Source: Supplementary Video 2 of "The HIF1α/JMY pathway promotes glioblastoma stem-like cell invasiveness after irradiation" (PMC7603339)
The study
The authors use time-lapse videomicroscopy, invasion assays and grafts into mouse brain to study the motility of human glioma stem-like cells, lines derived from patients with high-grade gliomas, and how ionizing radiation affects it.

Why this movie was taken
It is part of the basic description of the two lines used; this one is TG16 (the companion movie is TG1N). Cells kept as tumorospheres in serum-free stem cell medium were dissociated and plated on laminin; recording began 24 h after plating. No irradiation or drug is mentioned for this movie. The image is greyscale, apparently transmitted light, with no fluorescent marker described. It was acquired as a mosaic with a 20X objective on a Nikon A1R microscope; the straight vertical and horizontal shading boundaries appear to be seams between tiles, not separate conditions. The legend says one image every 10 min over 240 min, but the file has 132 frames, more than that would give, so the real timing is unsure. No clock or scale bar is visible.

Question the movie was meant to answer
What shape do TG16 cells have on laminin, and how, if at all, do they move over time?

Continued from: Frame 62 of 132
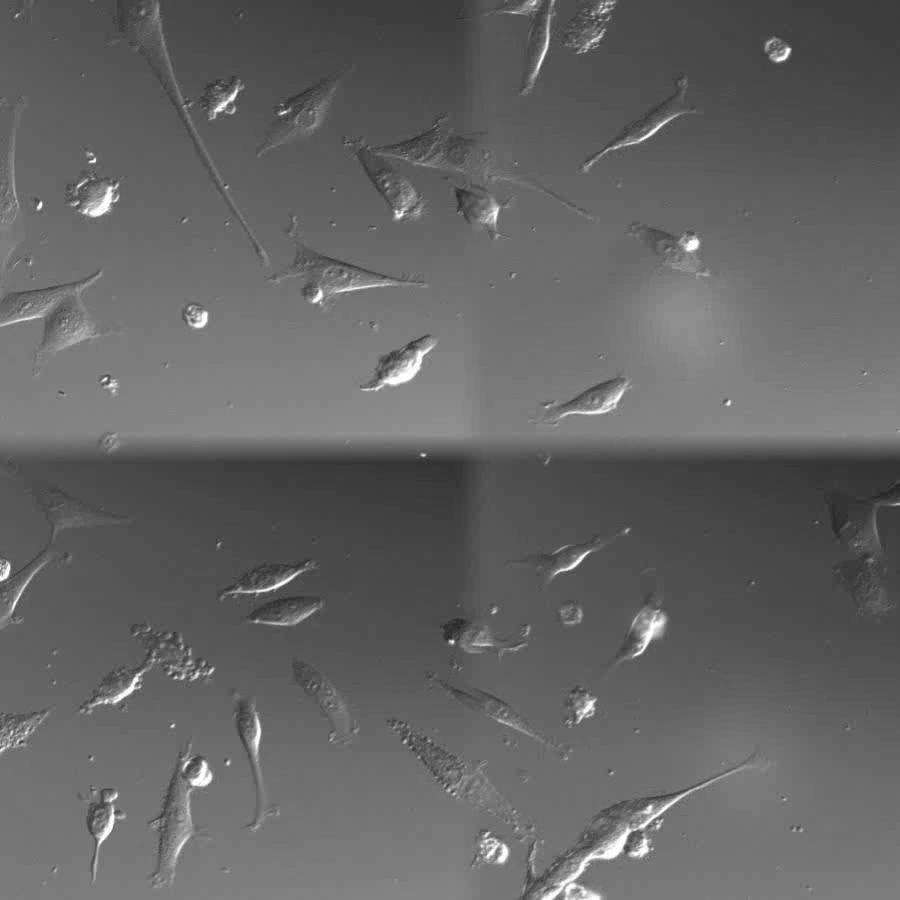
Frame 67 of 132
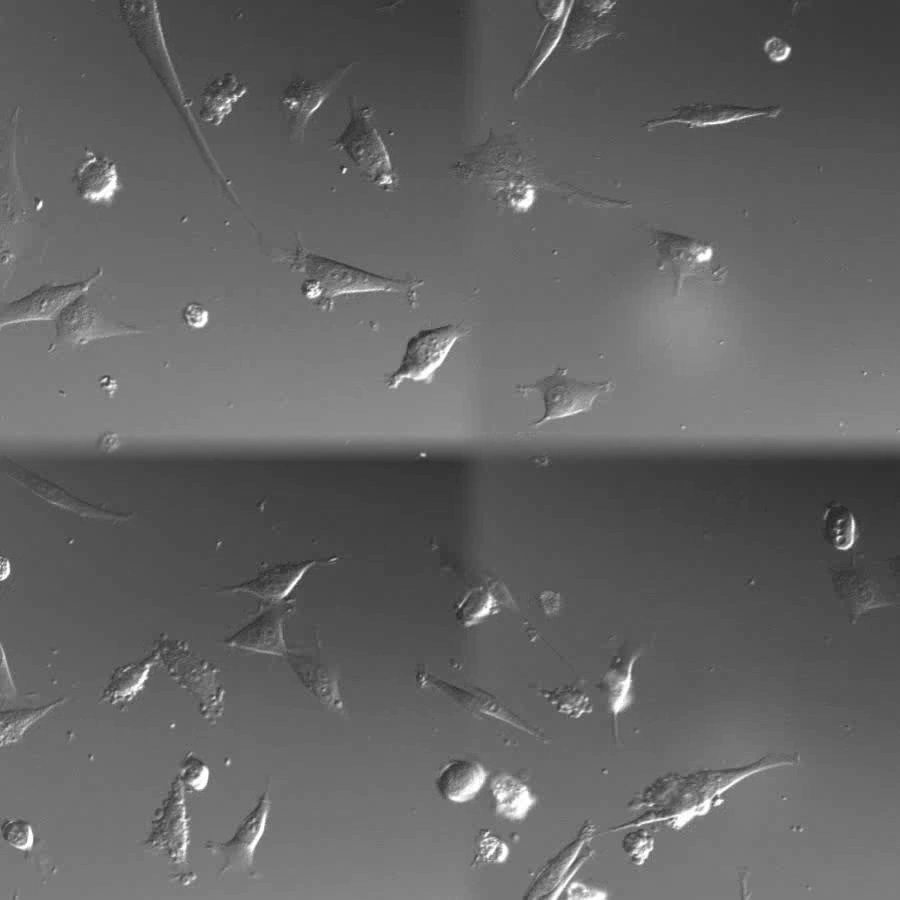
The clustered cell is now being carried along its own long process. Its body rounds up, leaves the spindle at the base and re-elongates, bleb-covered, nearer the tip, trailing a thin tail. The tip itself shifts only slightly, so a stable front adhesion probably held while myosin II pulled the body forward, supporting the traction-line idea.

Pebbling now looks less like a death sign. The large pebbled cell near the cluster shortens, then becomes a big smooth sphere within about a frame. That fits mitotic rounding, but no daughters are visible; the rough ball beside it appears later and could have come from the cluster. I should correct my last note: the "heap of blebs" at lower left has partly flattened, so death is less likely there.

The cell carrying rough bodies stretches to touch the rough ball below, lengthens, compacts beside it and moves past as a spindle, so contact again is brief. In the upper centre, one of the overlapping cells peels away, while the others remain together.

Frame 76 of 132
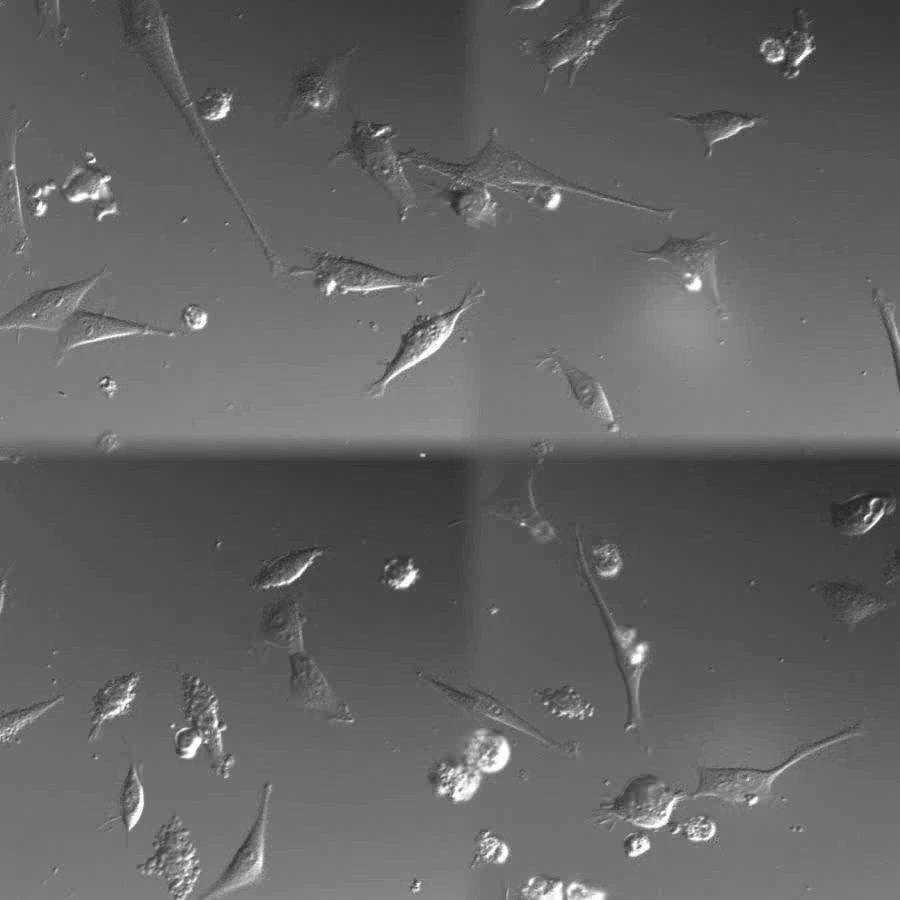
The cell on the right that carries rough bodies now pairs with a neighbour again. The flat cell resting on a smooth round one slides off and lines up with it process to process. The contact lasts several frames, then the upper cell turns into a triangle and leaves, apparently taking the pale round body with it. That fits alignment followed by repolarization, though "brief" contact was too strong. The abandoned round cell grows spikes, blebs, and ends elsewhere as a rough ball, probably another hop.

On the long process, a rounded, spiky cell and a triangle are now distinct, joined by a thin strand, and the tip advances. My account of one cell travelling along its process is therefore doubtful: two cells may have overlapped, or the base spindle caught up.

The big smooth sphere holds its shape until two blebbing bodies replace it, favouring mitosis, although its rough neighbour could be one of them. At far left, a ball smooths, elongates, then becomes lobed beside separate fragments; disordered division or death are both possible.

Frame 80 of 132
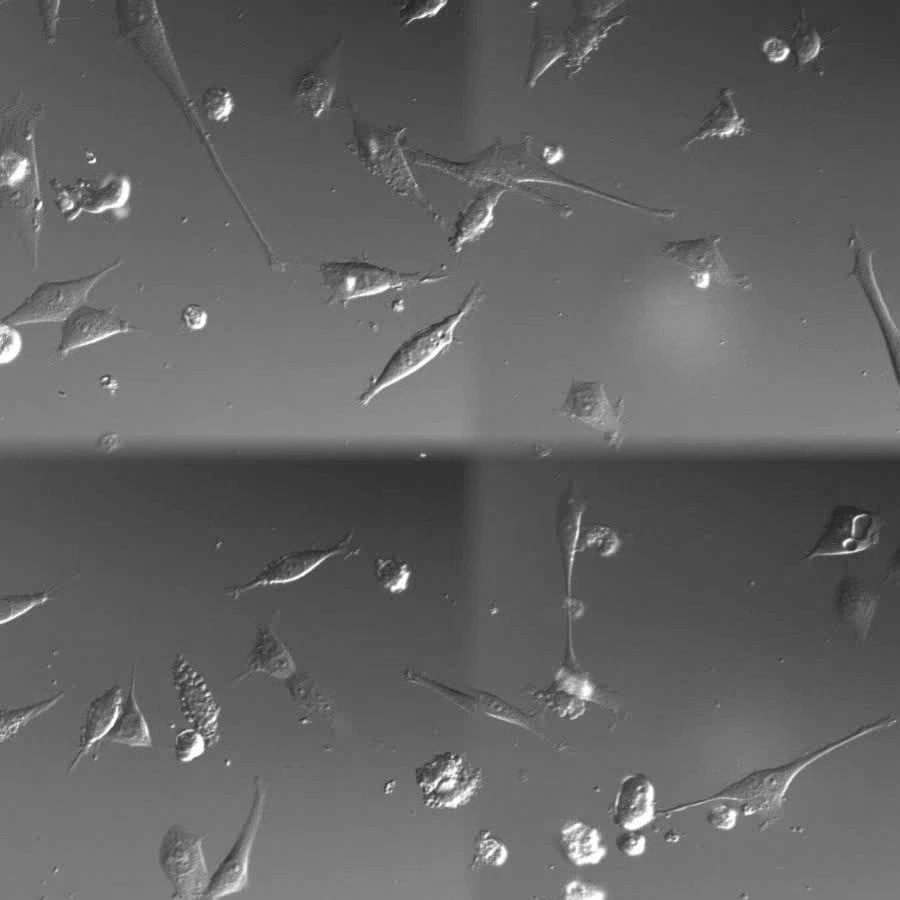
Severe blebbing is recoverable here, and very quickly. Of the two cobbled cells one above the other at lower left, the lower one becomes a smooth, flat cell between frames 79 and 80, while the upper one, the former "heap of blebs", stays cobbled with a round body at its side. Renewed adhesion with a relaxing cortex would explain the recovery. A small spindle nearby crawls up to another pebbled neighbour, which also looks smoother.

The right-hand pair meets again. The upper triangle returns, lines up with its partner and becomes a spindle, while the lower body moves away and compacts against the rough ball, leaving a thin strand between them. Reunion after separation suggests residual attachment or attraction, so contact inhibition alone is too simple.

On the long process, the tip advances and the triangular body follows, narrowing into a spindle behind a thin tail, as front-led traction predicts. Its rear neighbour rounds up.

The big sphere's division is becoming clearer. Its loose round neighbour has gone, probably drifting leftward as a smooth ball, and what remains in the sphere's own place is cut by a deep cleft into two rough halves from frame 77 on. That is what cytokinesis followed by blebbing daughters should look like, although two cells stacked together cannot be ruled out.

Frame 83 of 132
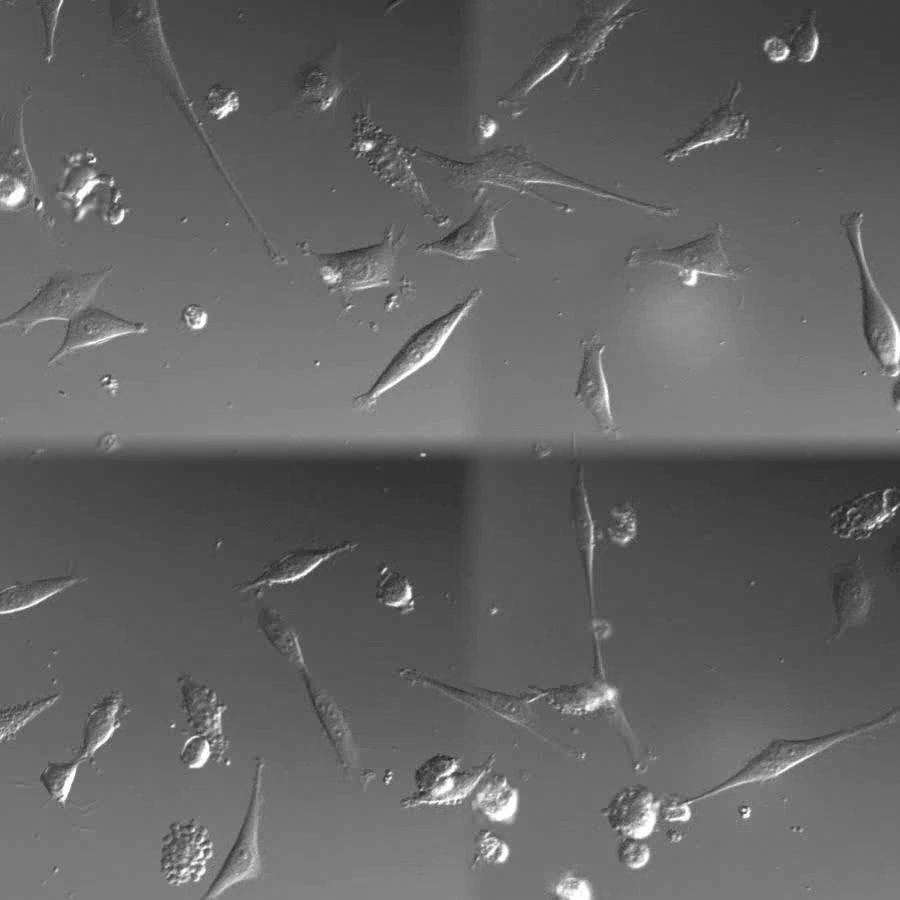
Severe blebbing in these cells can recur after recovery. At lower left, the flat cell that had just smoothed is pebbled again by the next frame and contracts into a cobbled disc. I should qualify my last note: its recovery was temporary and its survival is unsettled. Membrane–cortex attachment probably fails whenever contractility rises. Yet a faint pebbled cell nearby smooths, and it and its triangular neighbour become two spindles aligned end to end.

In the upper centre, a blebbing spindle leaves the overlapping group, compacts for about a frame, then respreads as a separate triangle, showing the release, contraction and re-adhesion sequence of a hop.

The clefted rough body opens further: by frame 82 one half stretches into a short spindle while the other stays rounded on top of it, as daughters respreading at different rates would. A loose ball that appears beside them at 83 is a third cell.

The right-hand pair stays linked while the upper cell fans into a triangle and renarrows. A flat process grows out below, so protrusion continues at both ends of the link.

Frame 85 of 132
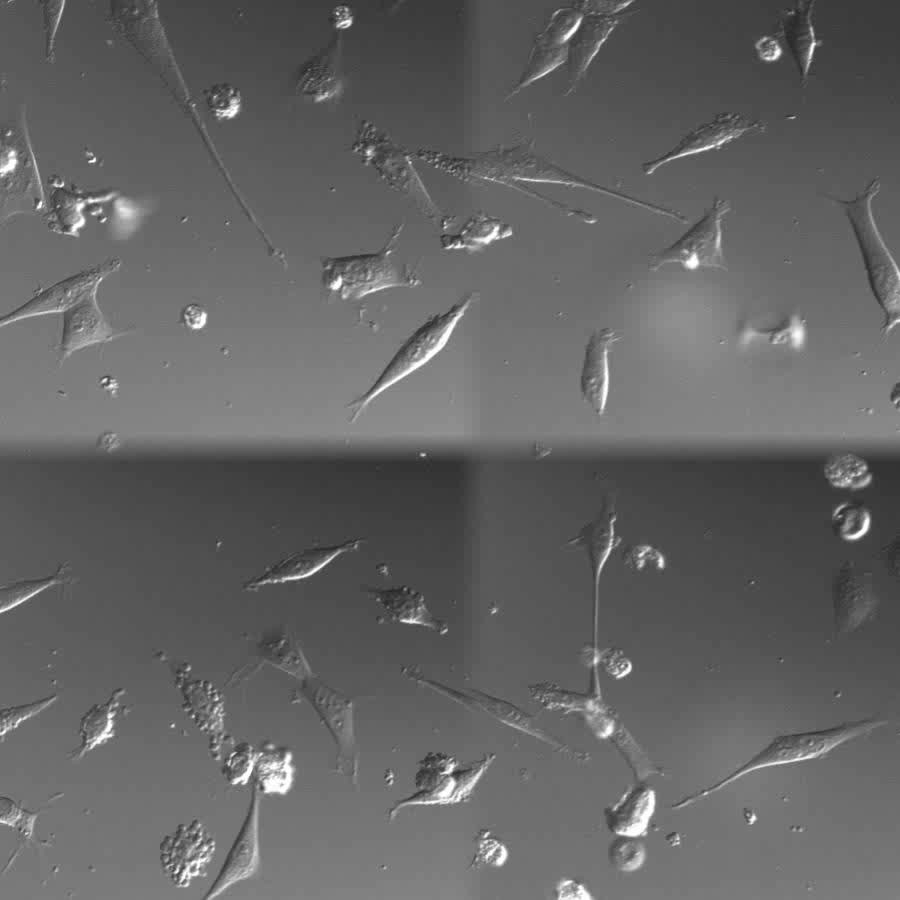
Adhesion is turning over faster than the frames are taken. The lone rough ball beside the end-to-end pair spreads into a thin, four-cornered cell by frame 84, then narrows and blebs again by frame 85. Integrin contacts probably form quickly there, then yield as contractility rises. The triangle beneath the pebbled upper-centre cell does the reverse, compacting into a blebbing mass against that cell's tail.

At lower left, the cells joined by a narrow neck separate: one stays bleb-covered, the other moves off and spreads spiky processes. Beside them, a smooth round cell briefly sends out processes, then becomes a rough ball touching another ball, which has probably drifted there from beside the clefted pair. That weakens the case for division based on such groupings.

The large pebbled cell at the right edge becomes a smooth sphere, then has a rough neighbour; it could be a daughter or a new arrival. The right-hand pair remains linked, while its lower process reaches the smoother, lengthened ball below.

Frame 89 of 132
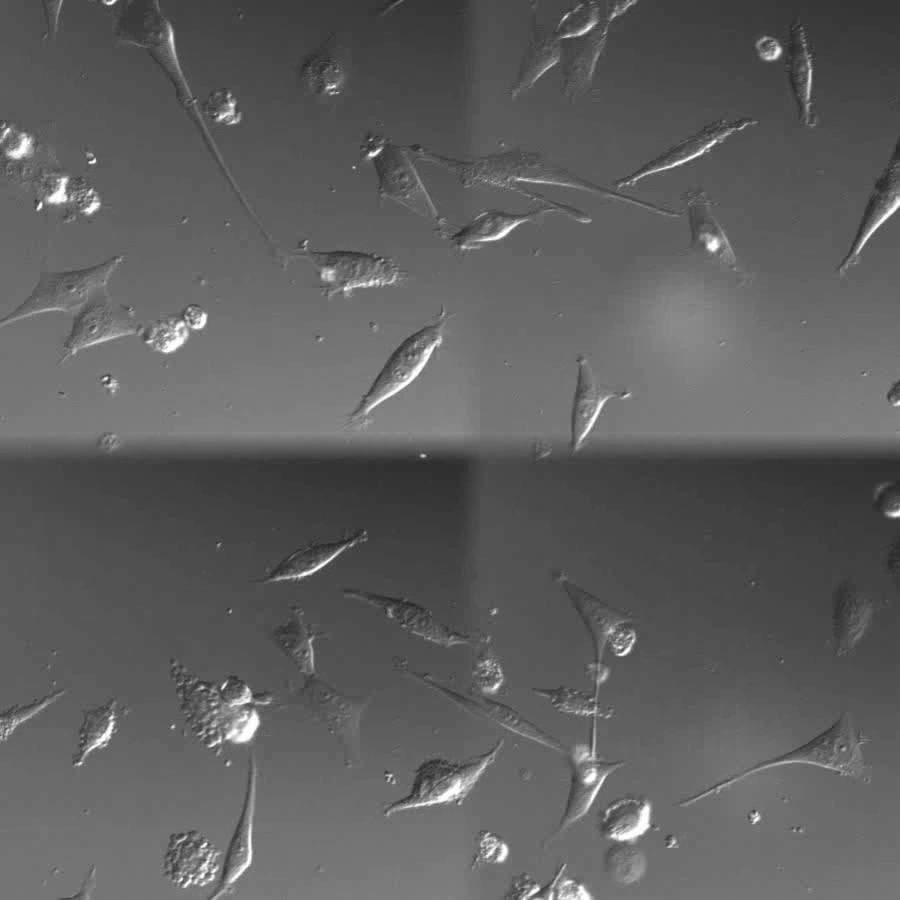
TG16 cells let go of each other and re-establish contact within a few frames. The end-to-end pair narrows to a point, parts as both cells contract, then re-elongates and touches again. This resembles the other pair's reunion: contact may trigger retraction, but it doesn't reliably drive cells apart. In that right-hand pair, the lower process leaves the ball, fans out and becomes a spindle pointing away from it, while the thin strand persists. The pebbled cell beside the strand stays behind, so it is a separate cell.

The blebbing mass beneath the upper-centre cell becomes a smooth sphere, blebs again and respreads as one spindle. This is adhesion loss and recovery without division. The compact blebbing cell above the long spindle also lengthens.

I should weaken the daughter reading at the right edge: the rough neighbour leaves the smooth sphere, and a similar ball appears progressively farther left, several diameters per frame. If it is the same cell, it is probably drifting, too fast here for ordinary crawling.

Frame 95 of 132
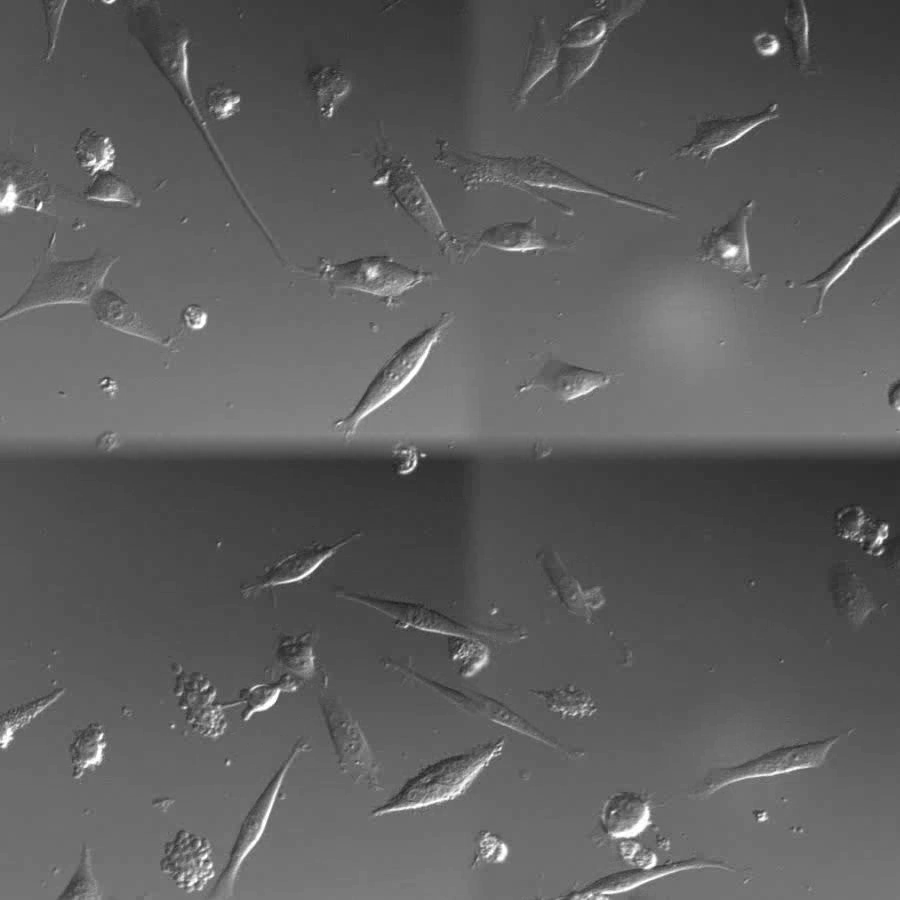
The right-hand pair loses its visible link. The thin strand persists as the lower cell joins the ball's group, then disappears around frame 94 as the upper cell shortens; a fine trail remains beneath it. This fits retraction overcoming residual attachment. A long spindle emerges beneath the ball, possibly the former partner.

At the right edge, the smooth sphere holds its shape, then is replaced at frame 94 by two blebbing bodies, each smaller than the sphere and with no loose cell seen nearby the frame before. Division is now likely there, even though the earlier rough neighbour was probably unrelated.

Single cells keep resetting their axes. The small triangle near the centre rounds, then spreads roughly at right angles to its former axis. The cell off the long process blebs at frame 91, respreads by the next, and regains contact with the process tip. At lower right, the fan-shaped front narrows while the opposite tail broadens, perhaps an early polarity reversal.

The cobbled disc at lower left stays cobbled, so not all severe blebbing resolves quickly.

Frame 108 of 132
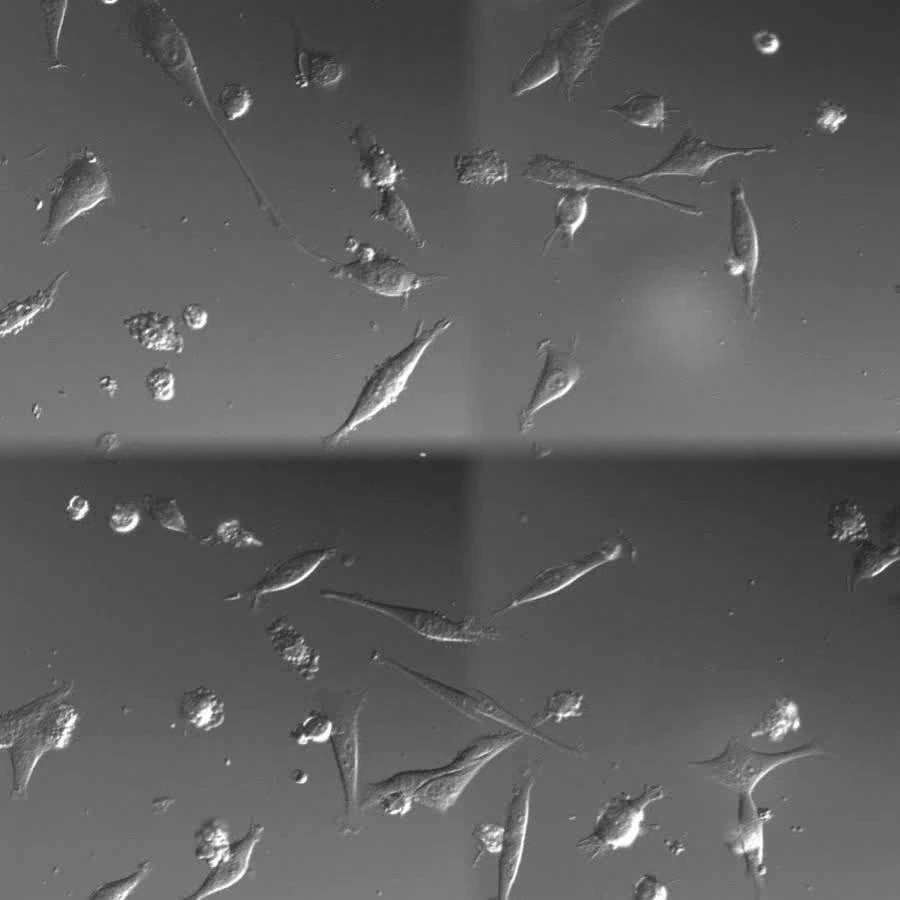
Several TG16 cells divide in quick succession. In the upper left, a pebbled spindle smooths, is a sphere at frames 102–103 and two bodies at 104; one is a spindle by 107 while the other still blebs. At the far left, a blebbing cell is a smooth sphere at 103–106 and two equal bodies at 107, which then press onto a large neighbour. At lower left, the cobbled disc rounds at 100 and is two rough bodies by 108. I should correct my last note: the disc was not fixed in its cobbled state, and severe blebbing does not bar division. A second cobbled cell there is a sphere at 98–103, then roughens with no clear pair yet.

The broad spindle where the big sphere divided now shows a lengthwise boundary, so the two probable daughters lie side by side.

Beside the large left triangle, the touching spindle blebs within two frames and stays cobbled, while the triangle lets go and narrows into a spindle moving away; lost adhesion by one partner probably freed the other. At lower right, the rounded cell respreads as one spiky cell, so not all rounding ends in division, and the neighbouring spindle fans into several corners and meets an upright cell. In the upper centre, the pebbled end of the long cell separates as its own body, so two overlapping cells are likely there.

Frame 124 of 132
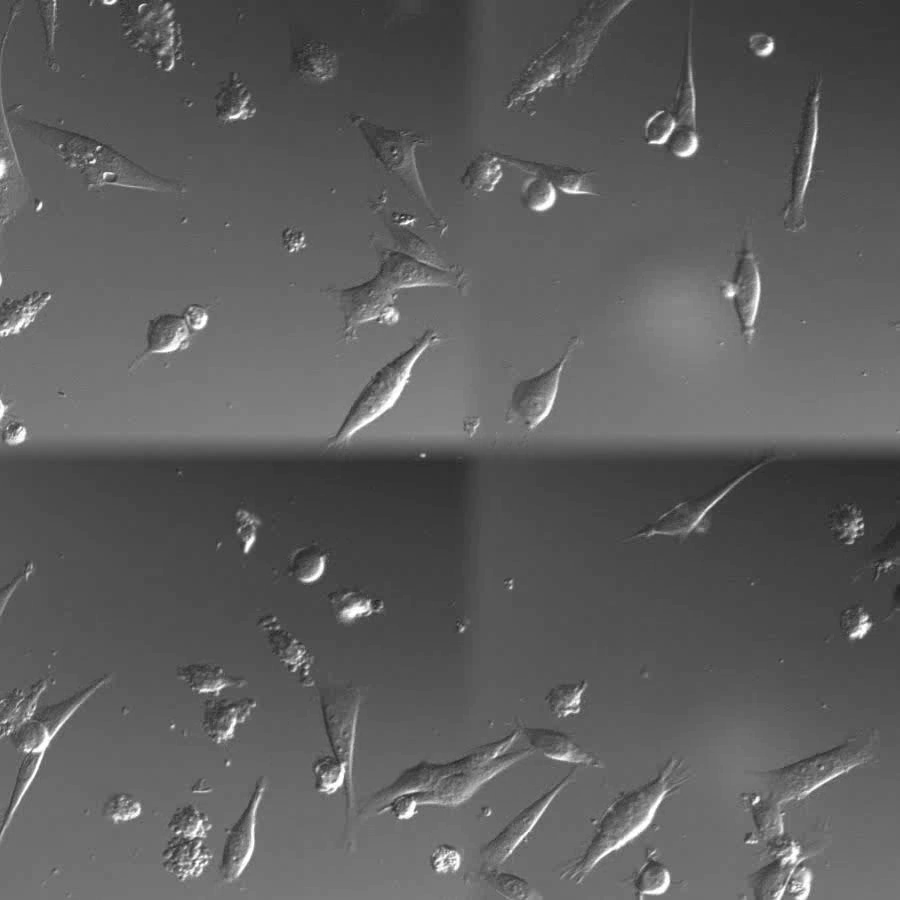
Division continues, including among heavily blebbing TG16 cells. The cell at the tip of the long process becomes a smooth sphere at frame 109, splits at 113 into two bodies that bleb, and by 123 both have flattened against a neighbour. At lower left, the second cobbled cell that rounded earlier becomes lobed, then two similar cobbled bodies by 116, which later begin to flatten; a probable daughter pair makes a merely relaxed cortex the weaker explanation there. The disc's two bodies remain side by side. The central long bipolar cell is a sphere by 115 and two adjoining blebbing bodies at 118. A neighbouring spindle has just rounded, with its outcome still open.

The upper-left long-tailed cell loses its process by frame 109, as the cell touching its tip rounds up. Its body turns cobbled, while beaded remnants along the track gather into a small rough fragment. Probably the thin process broke under tension, perhaps pulled or released by the rounding neighbour, and its remains contracted.

Recovery continues elsewhere: the upper-right rough ball spreads by frame 113 and becomes a lasting spindle, and one cobbled cell at left becomes smooth and tailed.

